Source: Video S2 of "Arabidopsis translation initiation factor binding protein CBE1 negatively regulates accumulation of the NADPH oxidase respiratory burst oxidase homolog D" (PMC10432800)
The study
The authors look for genes that modify plant immune signalling, and study CBE1, a plant-specific protein known to interact with the translation initiation factor eIF4E1. They ask what it does in immune responses and where it sits in the cell.

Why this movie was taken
It follows CBE1 over time after an immune trigger; a companion movie shows a water (mock) control. Leaves of Nicotiana benthamiana transiently express eGFP-tagged CBE1 from the strong 35S promoter (overexpression in a heterologous plant). Leaf discs were taken 3 days after infiltration, kept overnight in water, then placed on a slide in 1 µM flg22, a bacterial flagellin peptide that plants perceive. Live confocal imaging, one panel, one channel: eGFP-CBE1, with colours reversed, so darker means more signal. Images are z-stacks taken every 2 min over 32 min; the clock is printed at lower right. Scale bar 50 µm.

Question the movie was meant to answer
Does the distribution of CBE1 within leaf cells change over time during flg22 treatment, or not?

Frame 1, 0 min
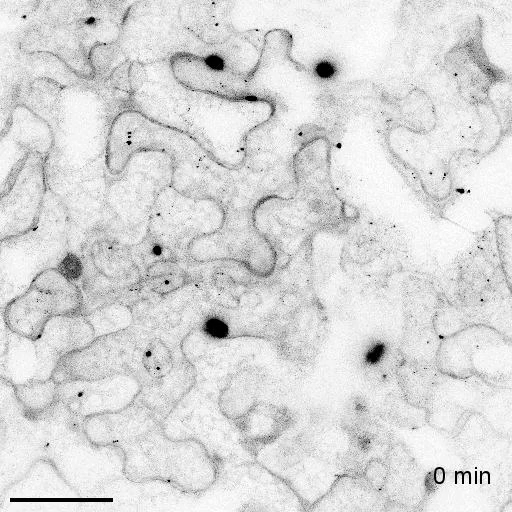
This is leaf epidermis, mostly jigsaw-shaped pavement cells, with a few small ovals that are probably stomata. In each pavement cell a large vacuole presses the cytoplasm into a thin layer against the wall, so cytoplasmic eGFP-CBE1 traces the lobed outlines and forms a faint haze where that layer is seen face-on.

CBE1 associates with eIF4E1, which binds mRNA caps to start translation. Flg22 is known to act through the receptor FLS2 and its co-receptor BAK1 at the plasma membrane, triggering calcium influx and a reactive oxygen burst within minutes, followed by changes in transcription and translation. The experiment asks whether CBE1 redistributes during that response.

At the start, CBE1 already occupies several pools: the cortical cytoplasm, scattered puncta of about a micrometre, and a few bodies roughly 10 µm across. Four of these are far denser than the cytoplasm and a fifth, at the left, is paler. Their size fits nuclei, but without a nuclear marker overexpression aggregates are just as possible for the dense ones. The puncta could be mRNA–protein granules such as processing bodies, which this channel cannot confirm. Cells differ widely in signal, as expected from transient 35S expression. Because the peptide is already present, this is an early reference, not an untreated baseline; the water movie supplies the control.

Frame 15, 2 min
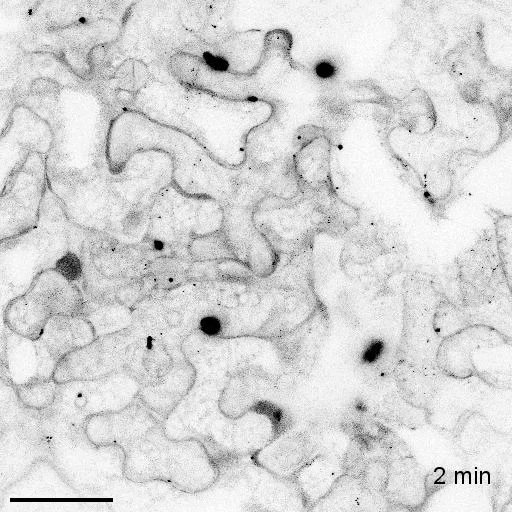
The cytoplasm is streaming, carrying eGFP-CBE1 around the cells without clearly changing how it is divided among its pools. In one pavement cell below centre, cytoplasm that loosely surrounded a clear, probably vacuolar, space has gathered into a dense crescent along the curve of a lobe, with a brighter spot inside. This looks like cytoplasm pooling beside the vacuole rather than CBE1 binding something new, although a cytoplasmic marker would be needed to tell.

Many puncta have changed position in two minutes while others, mostly along cell edges, barely moved. Such movement is typical of particles carried by actin–myosin XI-driven streaming. Short rows of dots may be single puncta caught at successive z-planes, so counting them would overestimate granule number.

The large bodies persist with small shifts and shape changes, compatible with nuclei in moving cytoplasm. Nothing here can yet be attributed to flg22.

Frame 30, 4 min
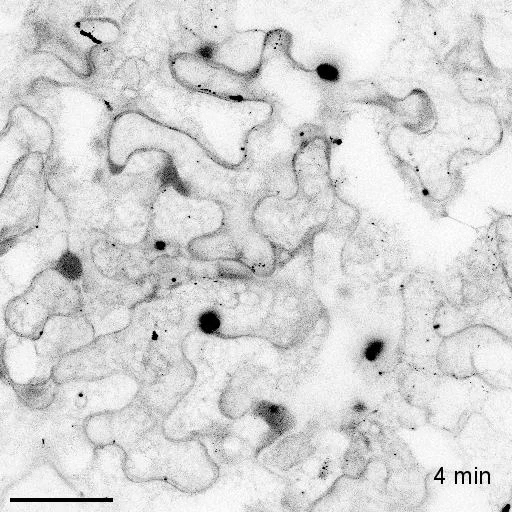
Streaming keeps reshuffling cytoplasm within the pavement cells, and eGFP-CBE1 goes with it. Above centre, a thin thickening along a lobe edge has given way to a dense wedge at the bend, and the crescent below centre has broadened around its bright spot. The diffuse signal piles up where cytoplasm is thick, which suggests local pooling rather than a cell-wide change in CBE1 localization. Some outlines also changed, so a slight focal shift may contribute.

The particles behave differently from one another. An elongated body on an upper cell edge has slid roughly 8 µm along it, while a punctum near the upper left has probably become a streak of overlapping dots, as a particle moving during the z-stack would. Both fit actin–myosin transport.

Several large bodies barely moved, but the elongated one at the top is now a small, blurred remnant. It may have left the imaged depth or be a mobile aggregate, so my nuclear reading is weaker for it. No consistent flg22-linked redistribution is evident.

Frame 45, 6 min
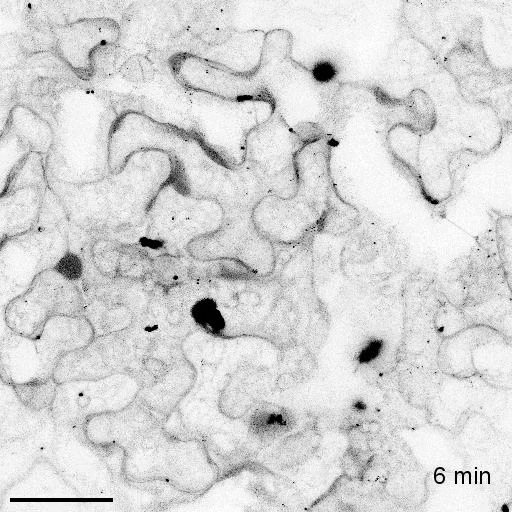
Streaming continues to shift cytoplasm within the pavement cells, and the diffuse eGFP-CBE1 follows it. Above centre, a pool in one lobe corner has drained while cytoplasm has thickened along the long upper edge of the same lobe. The nearby wedge persists but now trails down an adjoining edge, and the crescent below centre has thinned to a haze around several dark spots.

The compact bodies are also mobile. The round central one now looks larger and ragged, and a smaller one above it is drawn out to about 12 µm. Both were probably moving while the z-stack was taken, so I would not read this as growth or fusion. The upper-left streak is gone and a single punctum lies nearby, which supports that reading.

A paler, angular body at the left stayed put, so the large bodies may be a mixture of nuclei and aggregates. CBE1 still shows no shared shift between pools that would point to flg22.

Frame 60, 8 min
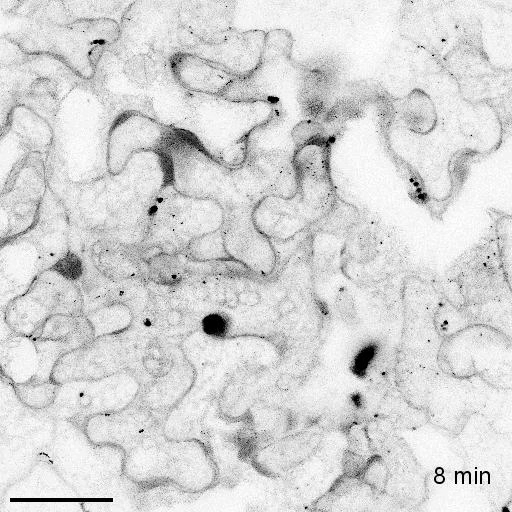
Streaming is still redistributing cytoplasm within the pavement cells. In the large lobed cell above centre, the wedge and the upper-edge thickening now join in one broad patch across the lobe neck, probably cytoplasm filling the narrow space beside the vacuole. A new thin line crosses a lower lobe of this cell, perhaps a transvacuolar strand or the edge of a cytoplasmic sheet.

The central body is compact and round again, about 12 µm across, which supports motion during the z-stack as the cause of its ragged outline at 6 min. The dark body near the top has gone, leaving diffuse cytoplasmic signal nearby, and the smaller body above the central one is missing from its place, with two dots higher up that may or may not derive from it. Such losses suggest transport or departure from the imaged depth, though dispersal is possible. The paler body at the left remains, a better nuclear candidate.

CBE1 puncta persist alongside the diffuse pool, with no coordinated flg22-linked shift.

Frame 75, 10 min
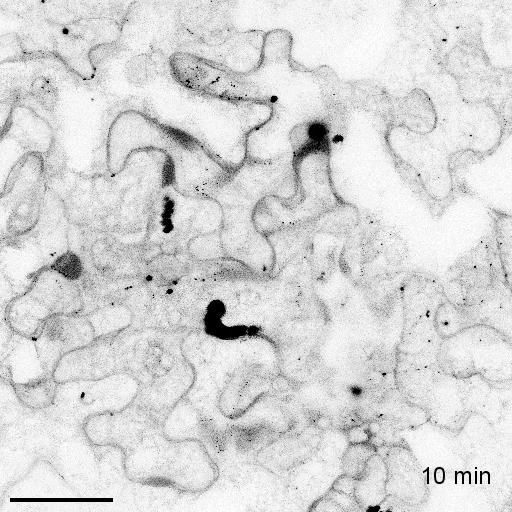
Streaming seems to be moving even the largest CBE1 bodies through the pavement cells. The compact central body is now a hooked trail about 30 µm long, following the cell edge and tapering to a beaded tip. A smaller pair of bodies above left has become a scalloped rod of about 17 µm. Scalloping is what one body imaged at successive z-planes would leave, so rapid travel during the stack is likelier than growth or fusion, although real stretching is possible. Such speed would be unusual for a nucleus, so I now favour a mobile, CBE1-rich cytoplasmic aggregate, perhaps from overexpression. The paler left-hand body remains the better nuclear candidate.

Near the top, a dense round body sits on pooled cytoplasm, about 33 µm from where one was last seen at 6 min. The diffuse patches seen between these two places at 8 min would fit a body passing at another depth. If it is the same body, transport explains the loss better than dispersal. The elongated body at right is missing, and the lobe-neck cytoplasm has split into two edge pools. Fine puncta and diffuse CBE1 persist, with no cell-wide shift between pools that points to flg22.

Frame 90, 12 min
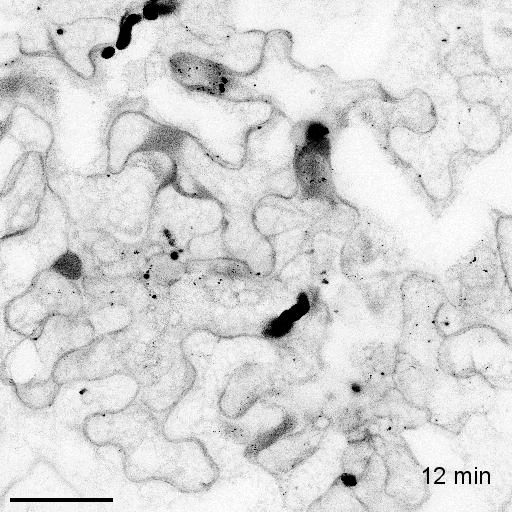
Streaming is still carrying the large CBE1 bodies through the pavement cells. The central one now lies about 30 µm further along, on the side where its beaded tip pointed at 10 min, which supports the trail being its path during the z-stack. It is again drawn out, so real stretching by the stream cannot be excluded. A beaded chain over 40 µm long has appeared along cell edges at the top, either one fast body recorded repeatedly or several in file. The scalloped rod has gone, leaving smaller dots nearby of uncertain origin. The paler left-hand body has not moved, keeping it the best nuclear candidate.

Cytoplasmic pooling is reversible: the two edge pools in the lobe neck have largely given way to a broad patch across it. Below the anchored dense body near the top, puncta-bearing cytoplasm now fills the lobe, probably displacing vacuole from the imaged depth. Diffuse and punctate CBE1 persist together, so these changes look local rather than a shared response to flg22.

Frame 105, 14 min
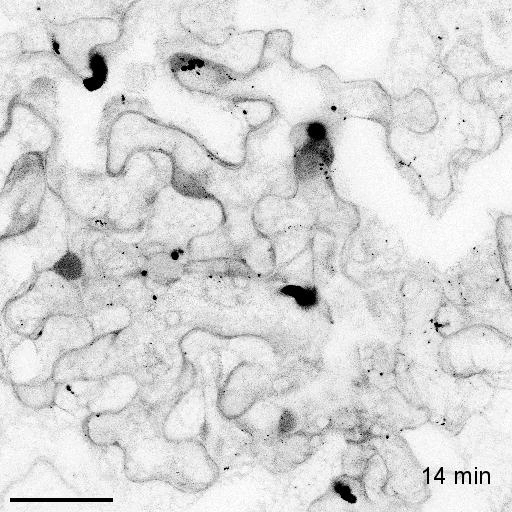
Streaming in the pavement cells continues, and the large CBE1 bodies change shape as they travel. The beaded chain at the top has been replaced by one hooked body, about 18 µm long, just past the chain's lower-left end. That favours a single body recorded repeatedly during the z-stack over several in file. The central body has shortened from about 27 to 17 µm near its leading end, so its earlier length was probably motion or reversible stretching.

Diffuse CBE1 again follows the cytoplasm: the lobe-neck patch has cleared while a dense pool has formed about 25 µm further along the lobe edge. In the lobe left of the anchored dense body, larger puncta now cluster at the opposite end, perhaps carried together. New thin lines above the central body may be transvacuolar strands.

Three puncta left of centre and the paler left-hand body barely moved, so transport is selective. Fourteen minutes into the recording, all pools persist without a shared flg22-linked shift.

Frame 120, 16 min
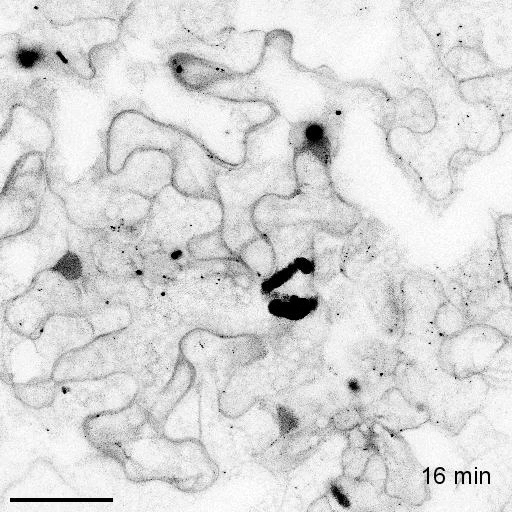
Streaming is still moving the CBE1-rich bodies through the pavement cells, and the central one has changed most. Where there was one 17 µm body, a bent bar of roughly 27 µm now lies above a thicker, scalloped mass of about 24 µm, with faint granular signal between their near ends. One body doubling back during the z-stack could leave both shapes, but splitting or arrival of a second body is possible. The bar runs nearly parallel to the oblique thin line seen here at 14 min, so it may be travelling along a transvacuolar strand.

The hooked body at upper left has gone, and a blurred round one lies about 33 µm further on, probably the same body.

Cytoplasm has drained from the lobe-edge pool, and the nearby puncta cluster has broken up, so clustering is transient. The paler left-hand body stayed put, and a similar angular one below centre also persists, a second nuclear candidate. No shared flg22-linked shift is evident.

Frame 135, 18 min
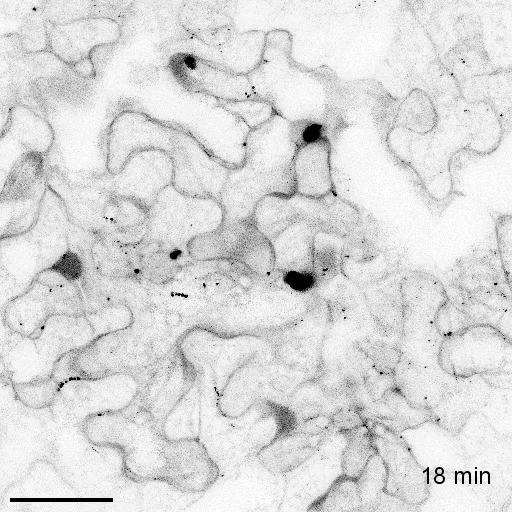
Streaming in the pavement cells still transports the CBE1 bodies, and the central pair has resolved into one compact body about 14 µm across. That favours a single body doubling back during the 16 min z-stack over lasting division, although a second one could have left the imaged depth. The blurred upper-left body has vanished while pale cytoplasm remains nearby, so carriage out of view is likelier than dispersal, though not proven.

Smaller particles switch between resting and moving. Two of the three long-stationary puncta left of centre hold their places, but the third has probably given rise to a beaded row about 8 µm long nearby, as if it had released from an anchor and joined the stream.

Diffuse CBE1 now fills a lobe just above centre, probably as cytoplasm pools there. The angular body below centre has become a crescent with a trailing edge, so I trust it less as a nucleus; the left-hand one is unchanged. All pools persist, without a shared flg22-linked shift.

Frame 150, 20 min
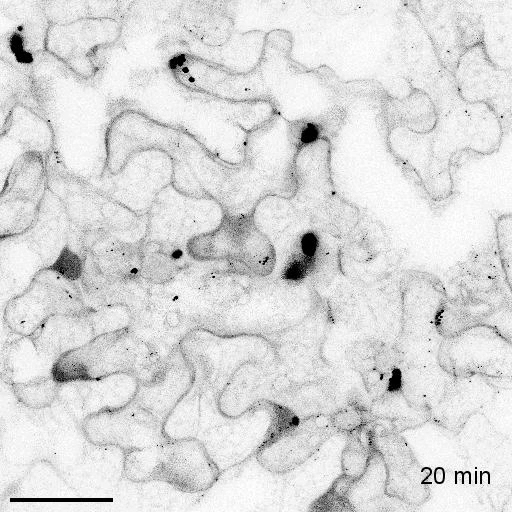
Streaming in the pavement cells is bringing dense CBE1 bodies into view as well as carrying them away. One about 15 µm long has appeared at the upper left, only about 6 µm from where a blurred body lay at 16 min before vanishing at 18 min. It is probably that body back from another depth, which argues against dispersal and new assembly there. An 11 µm one with small satellites lies at lower right, where only fine puncta were visible; delivery from elsewhere is likelier than assembly within two minutes, but not proven.

The central body is double again: a compact oval lies about 17 µm from a blurred remnant near its old position. A faint smear joins them, as one body moving during the z-stack would leave, although two bodies remain possible because the pairing has recurred.

The beaded row left of centre has given way to a small punctum at one end, so it was probably one particle that then paused. Cytoplasm has pooled in a lower-left lobe and drained around the body in the top lobe, now beside several dots. The left-hand nuclear candidate holds still. Diffuse and punctate CBE1 persist, with no shared flg22-linked shift.

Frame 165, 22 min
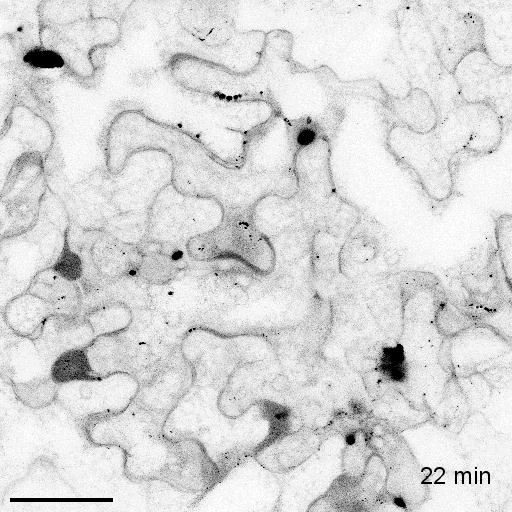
Streaming in the pavement cells has now carried both central CBE1 bodies out of view, leaving only pale cytoplasm, so departure still seems likelier than simultaneous dispersal. In the top lobe, the clustered body and its satellites have left the tip, and a beaded row lies about 30 µm away along the same lobe's lower edge, probably the same material in transit. The lower-right body is now a ragged block about 18 µm long. Motion during the z-stack could explain that, though added material is possible.

Diffuse CBE1 has moved with the cytoplasm too. The lower-left pool, previously graded, is now an evenly dense, sharp-edged domain resembling the left-hand nuclear candidate, which has itself rounded up and gained a thin tail. Both may be cytoplasm wedged between vacuole and wall, so I trust the nuclear reading less.

Two puncta left of centre and the body between the upper lobes barely moved, so transport remains selective. All pools persist, with no shared flg22-linked shift.

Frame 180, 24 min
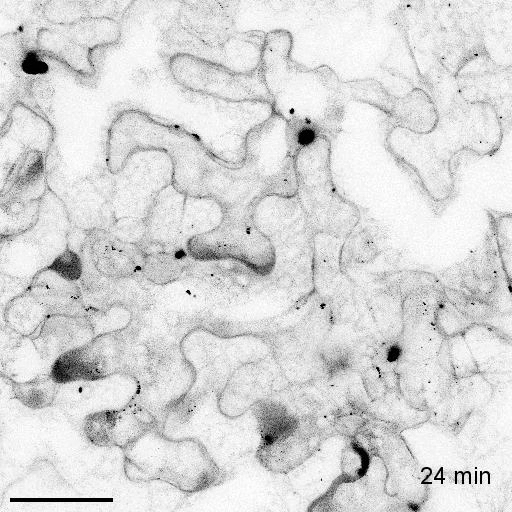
Streaming in the pavement cells keeps moving and reshaping CBE1-rich material. The ragged lower-right body is compact again, about 8 µm across and in almost the same place, so its 18 µm size at 22 min was probably motion during the z-stack rather than added material. Near the bottom, a small round body has given way to a smooth crescent about 17 µm long that follows the lobe's curve. Its lack of beading makes real stretching along the cortex plausible, although fast travel could also smear it.

The evenly dense lower-left domain has spread into a graded pool, which supports cytoplasm over a nucleus there. The left-hand candidate has lost its tail but stays put, so its identity remains open. Elsewhere, cytoplasm has drained from the large lobe's neck and gathered along its lower edge.

The body between the upper lobes is still anchored, while the beaded row has gone. Diffuse and punctate CBE1 persist, again without a shared flg22-linked shift.

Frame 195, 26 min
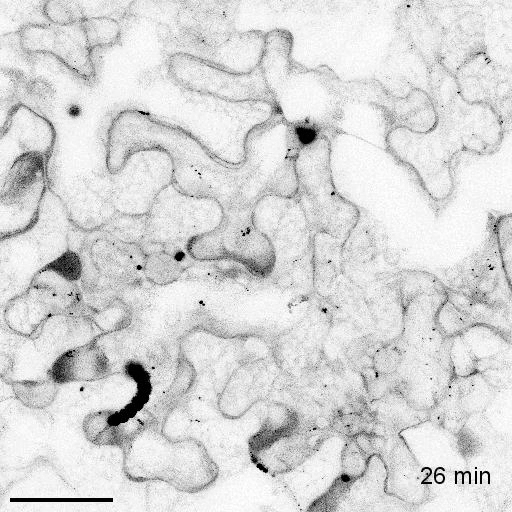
Streaming in the pavement cells has brought a large CBE1 body along the lower-left lobe edge, where only small puncta sat at 24 min. It appears as a scalloped, tapering arc about 40 µm long that follows the curve marked by those puncta, so both probably use the same cortical route. The scalloping again suggests one body recorded repeatedly during the z-stack. Covering 40 µm in under two minutes needs at least 0.3 µm/s, within reach of the 0.6–1.5 µm/s mean speeds reported for organelles and cytosol flow in this species (PMC4591342). De novo assembly is not excluded.

A thin strand about 27 µm long now joins the region of the body between the upper lobes to the facing cell edge, where none was visible at 24 min, probably a transvacuolar strand.

The bottom crescent has given way to a round body about 4 µm across, roughly 10 µm away. If it is the same body, its stretching was transient. The lower-right body has gone, and the upper-left one is missing, with a fainter body about 30 µm off.

The lower-left pool has parted around a clear, probably vacuolar space, and a clear zone below centre is spreading as the cortical haze there leaves view. The left-hand candidate stays put. No shared flg22-linked shift appears.

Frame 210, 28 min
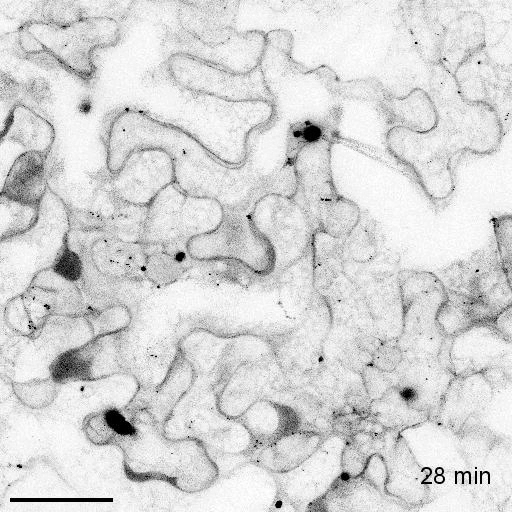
Streaming in the pavement cells seems to have carried the large lower-left CBE1 body to the end of its route. The 40 µm arc is now a compact body about 17 µm long, lying where the arc's tapered lower end was. That supports one body recorded repeatedly along its path over a long filament or new assembly, though contraction of a stretched body is possible.

The strand beside the body between the upper lobes is now a pair of faint lines with haze between, meeting the facing cell edge further along than at 26 min. A strand sweeping sideways during the z-stack, or a thin cytoplasmic sheet, would look like this.

In the lobe below the large body, diffuse CBE1 lines about 25 µm of cell edge, probably pooled cytoplasm. The lower-left pool has gathered again on one side of its clear space, so the parting was reversible. A blurred body has appeared at lower right, perhaps the one lost earlier.

The body between the upper lobes, now with satellites, and two puncta left of centre stay nearly in place. The left-hand candidate again grows a tail, as wedged cytoplasm could. The clear zone below centre keeps spreading and outlines look crisper, so the imaged depth is probably shifting. All pools persist, with no shared flg22-linked shift.

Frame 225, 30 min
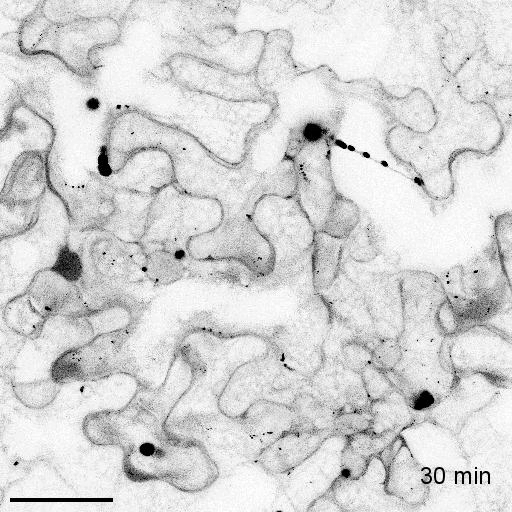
Streaming in the pavement cells now appears to use the strand beside the anchored body between the upper lobes as a track. The strand is a single line again and carries a file of CBE1 bodies over about 40 µm across a clear, probably vacuolar, space. It is probably a transvacuolar strand, which typically contains actin. The anchored body stays put but has lost most satellites, so these may have joined the strand. The uneven sizes and gaps favour several particles, though one recorded repeatedly during the z-stack is possible.

The large lower-left body has probably moved about 19 µm and is now round, some 7 µm across. A new body, drawn out to about 16 µm, lies along the outer edge of the large lobe at upper left. At lower right and upper left, blurred bodies have become crisp, supporting movement in depth rather than assembly.

Diffuse CBE1 has largely cleared from several lobe pools and gathered at the right, while the left-hand candidate stays dense. More fine puncta stand out at 30 min, but cell outlines have sharpened as well, so a shift in imaged depth could explain them. Diffuse and punctate CBE1 still coexist, without a redistribution that can be assigned to flg22.

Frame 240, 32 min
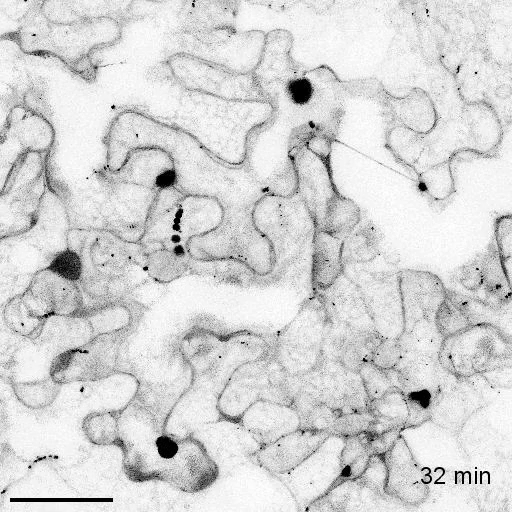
Streaming in the pavement cells has cleared the transvacuolar strand of its CBE1 bodies, while the strand itself persists as a thin straight line. That supports it as a transport track. One body remains at its far end, so 30 min may have shown a file of particles or one particle recorded repeatedly.

Anchoring is also reversible. The long-held body between the upper lobes has probably moved about 20 µm, out over the neighbouring clear space. Left of centre, a beaded column about 20 µm long now rises from a nearly stationary punctum, as if that particle had been released during the z-stack; its neighbour stays put. A dense body about 9 µm across has arrived just above the column, possibly the one at the large lobe's outer edge at 30 min.

Diffuse CBE1 has drained from the right-hand pool and thickened in the bottom lobe. The left-hand candidate is now about 200 µm² in area against about 120 µm² at 0 min, and denser, still unidentified. Fine puncta and outlines are crisper than in earlier frames and the clear zone below centre is at its widest, which together suggest a depth shift. Through 32 min, cytoplasmic and punctate CBE1 were continually rearranged, without a sustained shift between pools that can be separated from this change of depth.

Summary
In these *Nicotiana benthamiana* pavement cells, a large vacuole confines the cytoplasm to a thin cortical layer, with occasional strands crossing the vacuole. eGFP-CBE1 occupies this cytoplasm as diffuse protein, small puncta and a few dense bodies about 10 µm across, all present at 0 min and still present at 32 min. Cytoplasmic streaming, probably driven by actin and myosin XI, kept rearranging them. Diffuse CBE1 pooled and drained as cytoplasm moved, as in the lobe neck above centre, which was filled at 8 min and cleared by 16 min.

Dense bodies travelled along cell edges, often appearing drawn out or beaded and then compact again (10–12, 16–18 and 26–28 min), mostly as expected for motion during a z-stack. Other particles paused, some for many minutes. The body between the upper lobes held its place from about 10 min, then probably moved by 32 min. A probable transvacuolar strand appeared at 26 min, swept along the facing cell edge, carried CBE1 bodies at 30 min and was nearly empty at 32 min. From about 18 min a clear zone below centre spread from roughly 180 to 1,350 µm², and outlines sharpened late, so the imaged depth probably shifted.

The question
CBE1's position changed constantly, but I found no sustained, cell-wide shift between pools that can be assigned to flg22. Small puncta carried about 1–2% of the fluorescence until 28 min and about 2.5% at 30–32 min, against about 0.9–2.4% in the water movie. That late rise came with sharper outlines, and dark outlines partly inflate the counts, so it is not good evidence for new puncta. The water movie shows the same three pools, long body trails and CBE1 particles moving along a strand, so none of this needs flg22. The movie answers the question partly: movement is clear, and no redistribution is demonstrated. One field per treatment, saturated dense bodies and repeated recording of moving particles would hide modest changes. Peptide was already present at 0 min, nothing here confirms that the cells responded, and overexpression could mask a shift.

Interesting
The large CBE1 bodies may be deformable condensates or aggregates. The smooth crescent at 24 min, followed by a round body nearby at 26 min, hints at reversible stretching. Confidence is low, because motion could smear a rigid body. Fast single-plane imaging, photobleaching recovery and native-promoter expression would test this.

CBE1 particles appear to switch between anchoring and transport, as the body between the upper lobes and the beaded column at 32 min suggest. I am fairly confident of the switching but not of its cause. Processing bodies can bind myosins through DCP1 (PMC8153422), yet inert protein inclusions in *N. benthamiana* also drift passively with the cytosol (PMC4591342), so movement alone does not show that CBE1 is a motor cargo. Rapid tracking with myosin inhibition, plus organelle and processing-body markers, would help.

The angular left-hand body stayed in place but grew from about 120 to 200 µm² and became denser, mostly at the start and in the last 8 min. It may be a nucleus containing CBE1, but its changing outline fits wedged cytoplasm and the depth shift could explain the late gain. The water movie shows a fainter, round disc of about 15 µm with strands converging on it, a more typical picture of a nucleus. Confidence in the nuclear reading is low. A histone marker and a free-GFP control would distinguish these.

